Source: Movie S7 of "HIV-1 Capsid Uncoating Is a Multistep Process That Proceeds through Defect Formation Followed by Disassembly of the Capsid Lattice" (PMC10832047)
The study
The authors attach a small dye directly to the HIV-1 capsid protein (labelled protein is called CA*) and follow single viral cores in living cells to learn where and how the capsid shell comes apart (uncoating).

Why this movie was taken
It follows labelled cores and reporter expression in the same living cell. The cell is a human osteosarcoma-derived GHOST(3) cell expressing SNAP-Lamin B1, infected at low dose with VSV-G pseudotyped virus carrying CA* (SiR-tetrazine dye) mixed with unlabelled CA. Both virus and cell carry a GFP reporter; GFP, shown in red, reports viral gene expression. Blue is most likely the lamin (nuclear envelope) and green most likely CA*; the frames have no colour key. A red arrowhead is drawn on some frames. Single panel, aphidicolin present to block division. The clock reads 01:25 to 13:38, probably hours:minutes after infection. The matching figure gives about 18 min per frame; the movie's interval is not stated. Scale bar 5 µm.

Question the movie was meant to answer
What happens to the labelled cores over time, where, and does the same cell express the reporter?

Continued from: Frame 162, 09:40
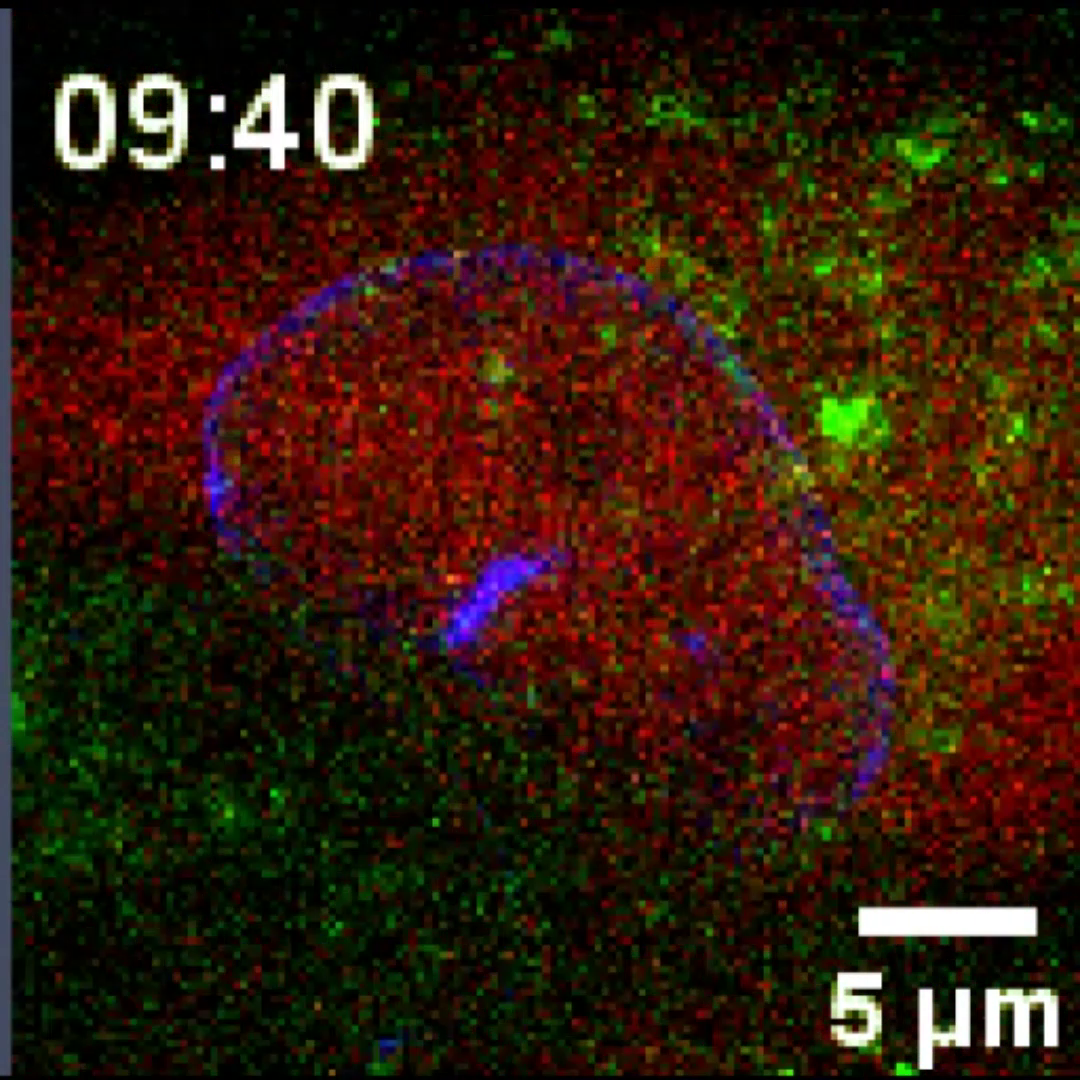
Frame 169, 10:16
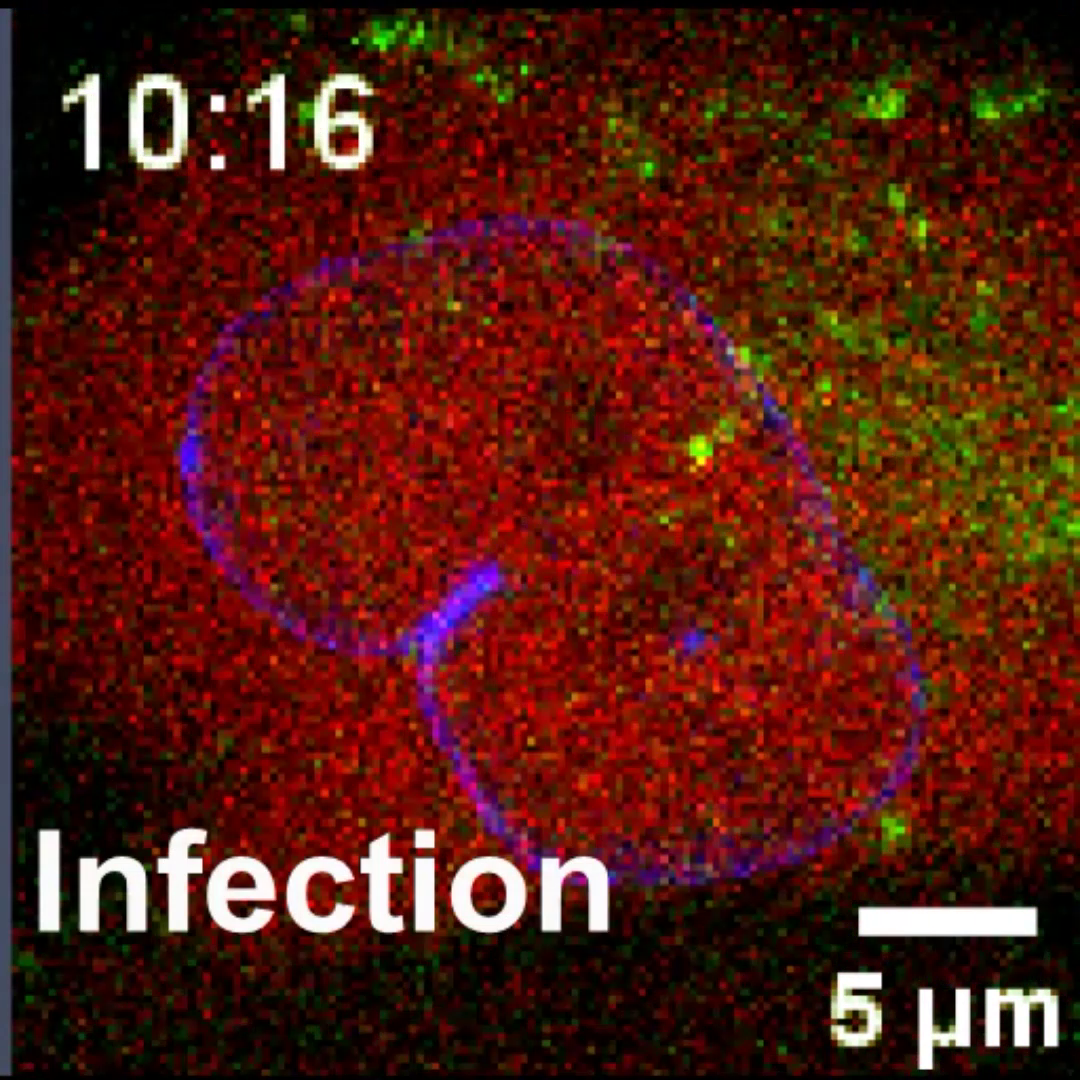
The cell is accumulating GFP quickly, and the authors mark "Infection" at 10:16, about 5.5 hours after "Uncoating" was first marked and roughly 1.5 hours after GFP first rose. Continued production, probably boosted by Tat, outpaces turnover: nuclear GFP is up by about a third between 09:40 and 10:16, and the cytoplasm brightens too. Darker patches in the nucleus are probably nucleoli, whose dense contents exclude GFP. The label therefore marks clear expression, not its start.

The nuclear envelope is intact: the lamin rim closes around both lobes by 09:58, supporting tilt or focus for its patchiness at 09:40. The GFP-poor area beside the fold was probably a neighbouring cell or space outside this one, since freely diffusing GFP would have filled it; GFP-containing cytoplasm now occupies part of it.

Two bright CA* bodies appear within the nuclear outline at 09:58; one, weaker, is visible at 10:16. At 09:58 each is about 1 µm wide and three to four times brighter than the tracked core, so they are probably organelles or virus clumps above or below the nucleus. Cores clustered inside it cannot be excluded in one plane, so linking expression to the tracked core remains an inference.

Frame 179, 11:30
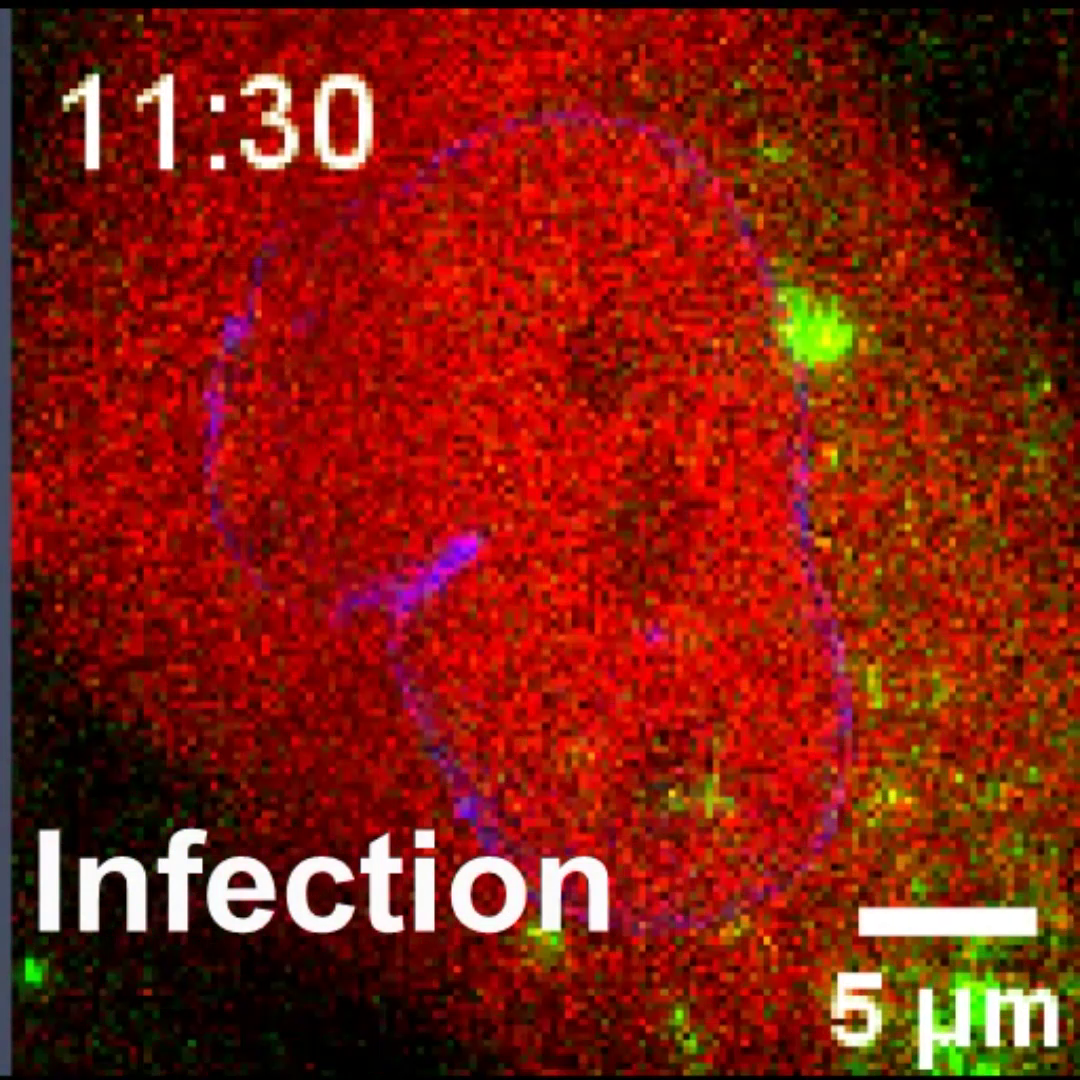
The infected cell keeps making GFP faster than it loses it: the signal climbs through the interval and by 11:30 fills nucleus and cytoplasm strongly enough to outline the cell's edges. Tat feedback on the cell's own reporter probably sustains this rise. Nuclear GFP now exceeds that in the CA*-rich cytoplasm next to it, probably because crowded organelles there exclude GFP. Two dark nuclear patches persist, supporting nucleoli.

A large CA* body appears outside the nucleus at 10:53 and lies against the envelope by 11:30. At roughly 2 µm it is far too big for one core, so it is probably an endosome or lysosome holding undelivered virus or dye, not a new docking event. The body inside the nuclear outline at 10:16 is gone by 10:35, when CA*-rich material clusters just outside the same stretch of rim, as expected if it was cytoplasmic. Only weak, shifting specks follow, in the lobe opposite the one that held the tracked core. The lamin rim thins beside the fold, probably from tilt or focus, since the fold itself persists.

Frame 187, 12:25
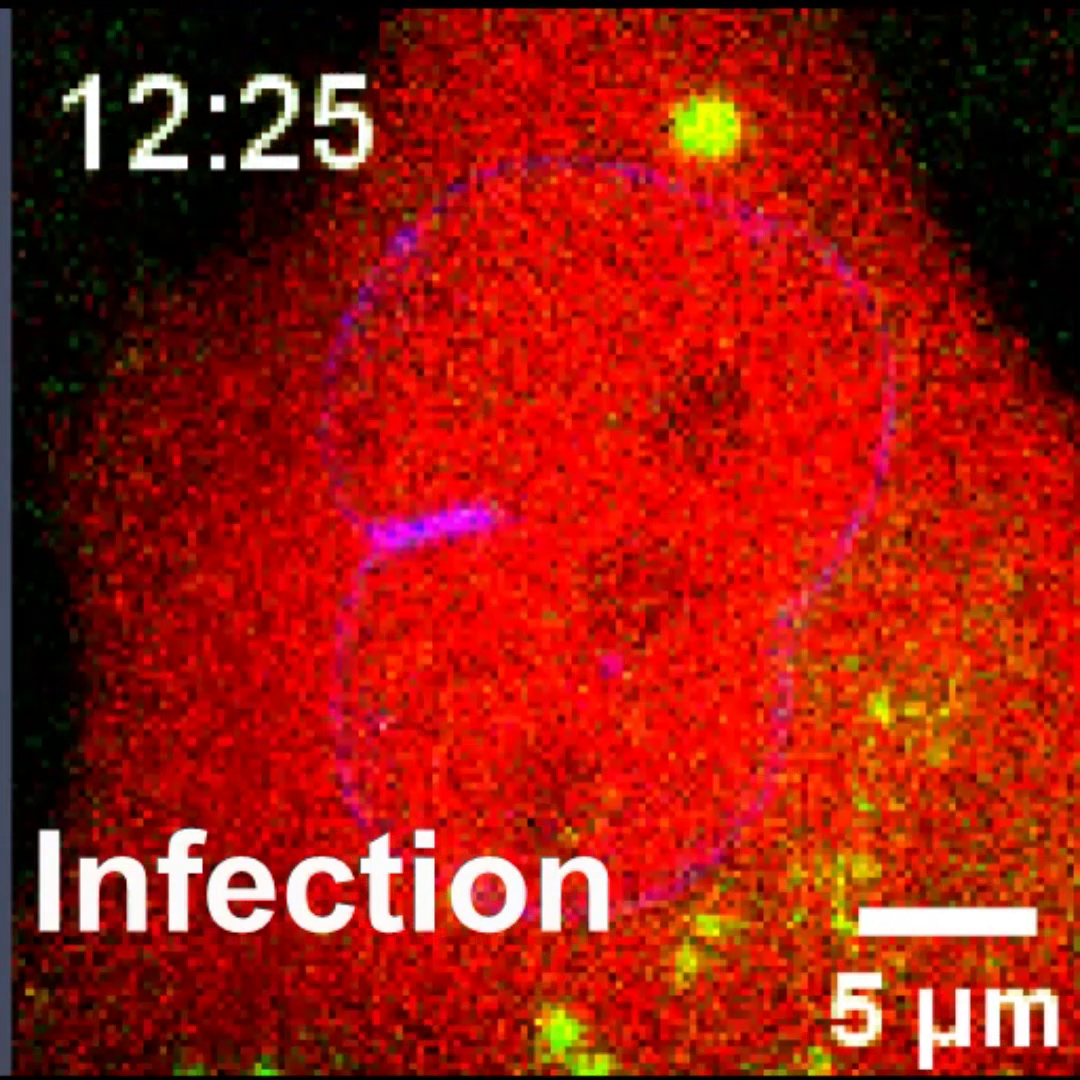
The infected cell is still building up GFP: nucleus and cytoplasm brighten further between 11:30 and 12:25, so production still outpaces loss more than seven hours after the marked uncoating. The signal nears the top of the display range, so any slowing would be hard to see. Three GFP-poor nuclear patches, probably nucleoli, are now visible. The cytoplasm on the fold side is also dimmer than the nucleus despite little CA*, so thin cytoplasm there, not only organelles as I suggested, probably contributes. The cell edge draws closer to the nucleus on that side, as in a cell changing shape or migrating.

The large CA* body lies within the nuclear outline at 11:48 and 12:06, then about 1 µm clear of it by 12:25, while the rim shows no break. A 2 µm body cannot pass through pores, so it probably slid over or under the nucleus as a mobile endosome or lysosome. It shows that a CA* signal inside the outline need not be inside the nucleus. The lower lobe's CA* specks do not persist, and no compact nuclear core reappears. The lamin rim closes around the fold; a small lamin spot inside the nucleus persists, probably an envelope invagination cut across.

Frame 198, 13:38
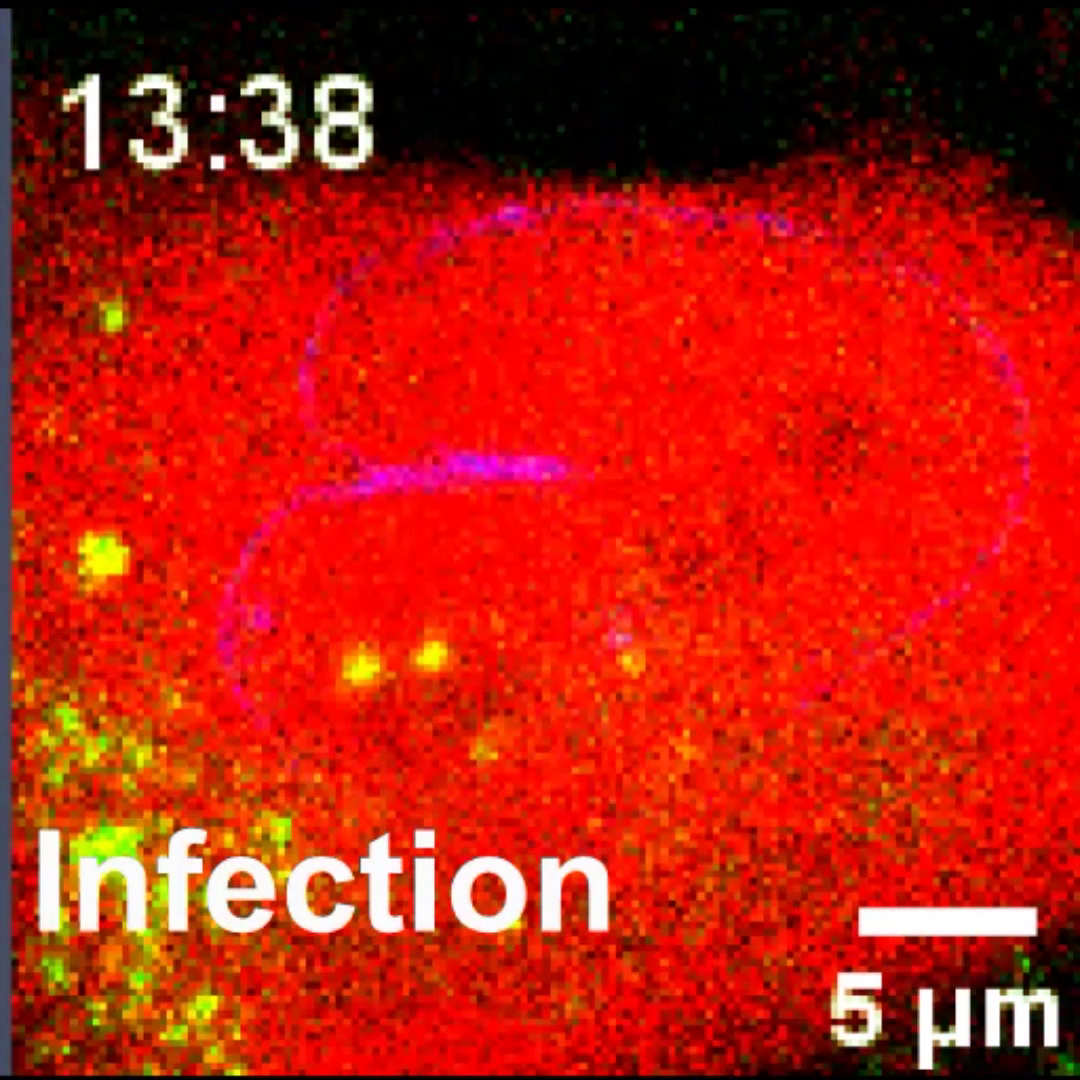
The infected cell reshapes while staying strongly GFP-positive. By 12:43 its edge lies close against the upper lobe, and by 13:01 the cell and nucleus are drawn out together. The lamin fold roughly doubles in length, so cytoskeletal forces probably deform the nucleus through its envelope, though tilt may contribute. Fold-side cytoplasm now nearly matches the nucleus in GFP, supporting thin cytoplasm as the reason it was dim. More than half of the nuclear signal is at the display limit by 13:20, so how much is new synthesis is unclear. The picture at 13:38 repeats the one at 13:20 with a new clock reading, so it says nothing about those last minutes.

CA*-rich organelles gather toward the lower lobe on the fold side, probably endosomes or lysosomes. Two bright CA* bodies overlie that lobe at 13:20. The lamin rim is incomplete there, and at about 1 µm each, with roughly three times the tracked core's signal, they look too large for single cores, so they are probably cytoplasmic material above or below the nucleus.

Overall, this cell shows probable nuclear entry, intranuclear loss of a trackable CA* spot, then GFP expression about four hours later. That order supports nuclear uncoating before productive infection, without proving that this core supplied the expressed genome.

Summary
An HIV-1 core must bring its genome through the intact envelope of a non-dividing nucleus, then open so the viral DNA can be used. Here a CA*-labelled core sat on the SNAP-Lamin B1 rim from 01:25 to 02:01 and moved with it, probably docked at a pore. It lay at the rim's inner edge at 02:20 (authors' "Entry") and clearly inside by 02:38, with no rupture seen and no large drop in CA*. CA* remained as a compact spot until 04:28 and was only a weak, diffuse trace at 04:46, when the authors first mark "Uncoating". Most labelled capsid protein was therefore probably lost inside the nucleus, near the envelope. In other work, reverse transcription weakens the shell until it breaks [PMC8466977]; the movie labels no DNA. GFP rose above background at 08:45 to 09:03, and the authors mark "Infection" at 10:16. GFP then climbed, probably amplified by Tat acting on the cell's own reporter, and reached the display limit by the end. Throughout, the nucleus rotated and folded, carrying the core with it while it could be followed.

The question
The movie partly answers it. The order is clear: the tracked core is on the envelope at 01:25 to 02:01, inside the nucleus with CA* at 02:38 to 04:28, and without a compact CA* spot at 04:46 and 05:05. No trackable spot returns to that lobe, although its rim is sharp again by 05:23. The same cell expresses GFP from about 08:45, strongly by 11:30. This supports uncoating inside the nucleus, about four hours before detectable expression. It does not show whether loss was sudden or stepwise, or prove that this core supplied the expressed genome. Nor can it exclude a core leaving focus: a speck at 05:23 is as strong as the core was at 04:28, though it lies elsewhere in the lobe and has no match at the next time point.

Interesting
First, the nucleus keeps deep lamin-lined folds and small internal lamin spots (01:25, 04:10, 06:55), probably invaginations. These could bring cytoplasm and viral cores close to the nuclear interior. Confidence is moderate that they are invaginations, low that they aid infection. Three-dimensional imaging with a pore marker, and perturbing folding, would test this.

Second, another CA* spot, about twice as strong as the tracked core, lies inside the opposite rim at 04:10, and diffuse CA* patches appear inside the nuclear outline from 06:18 to 06:55. These may be other cores with different fates, or CA* held at nuclear sites. Confidence is low in a single plane. Faster volumetric tracking with CPSF6, speckle and viral DNA labels would tell.

Third, bright CA* bodies 1 to 2 µm wide lie outside the nucleus and also cross its outline (08:26, 09:58, 13:20). The largest lies within the outline at 11:48 and 12:06 and is outside again by 12:25, so such bodies probably pass above or below the nucleus. They probably hold undelivered virus or dye in endosomes or lysosomes; confidence is moderate. Rab7 or LAMP1 markers, plus fusion-defective virus and dye-only controls, would distinguish these.

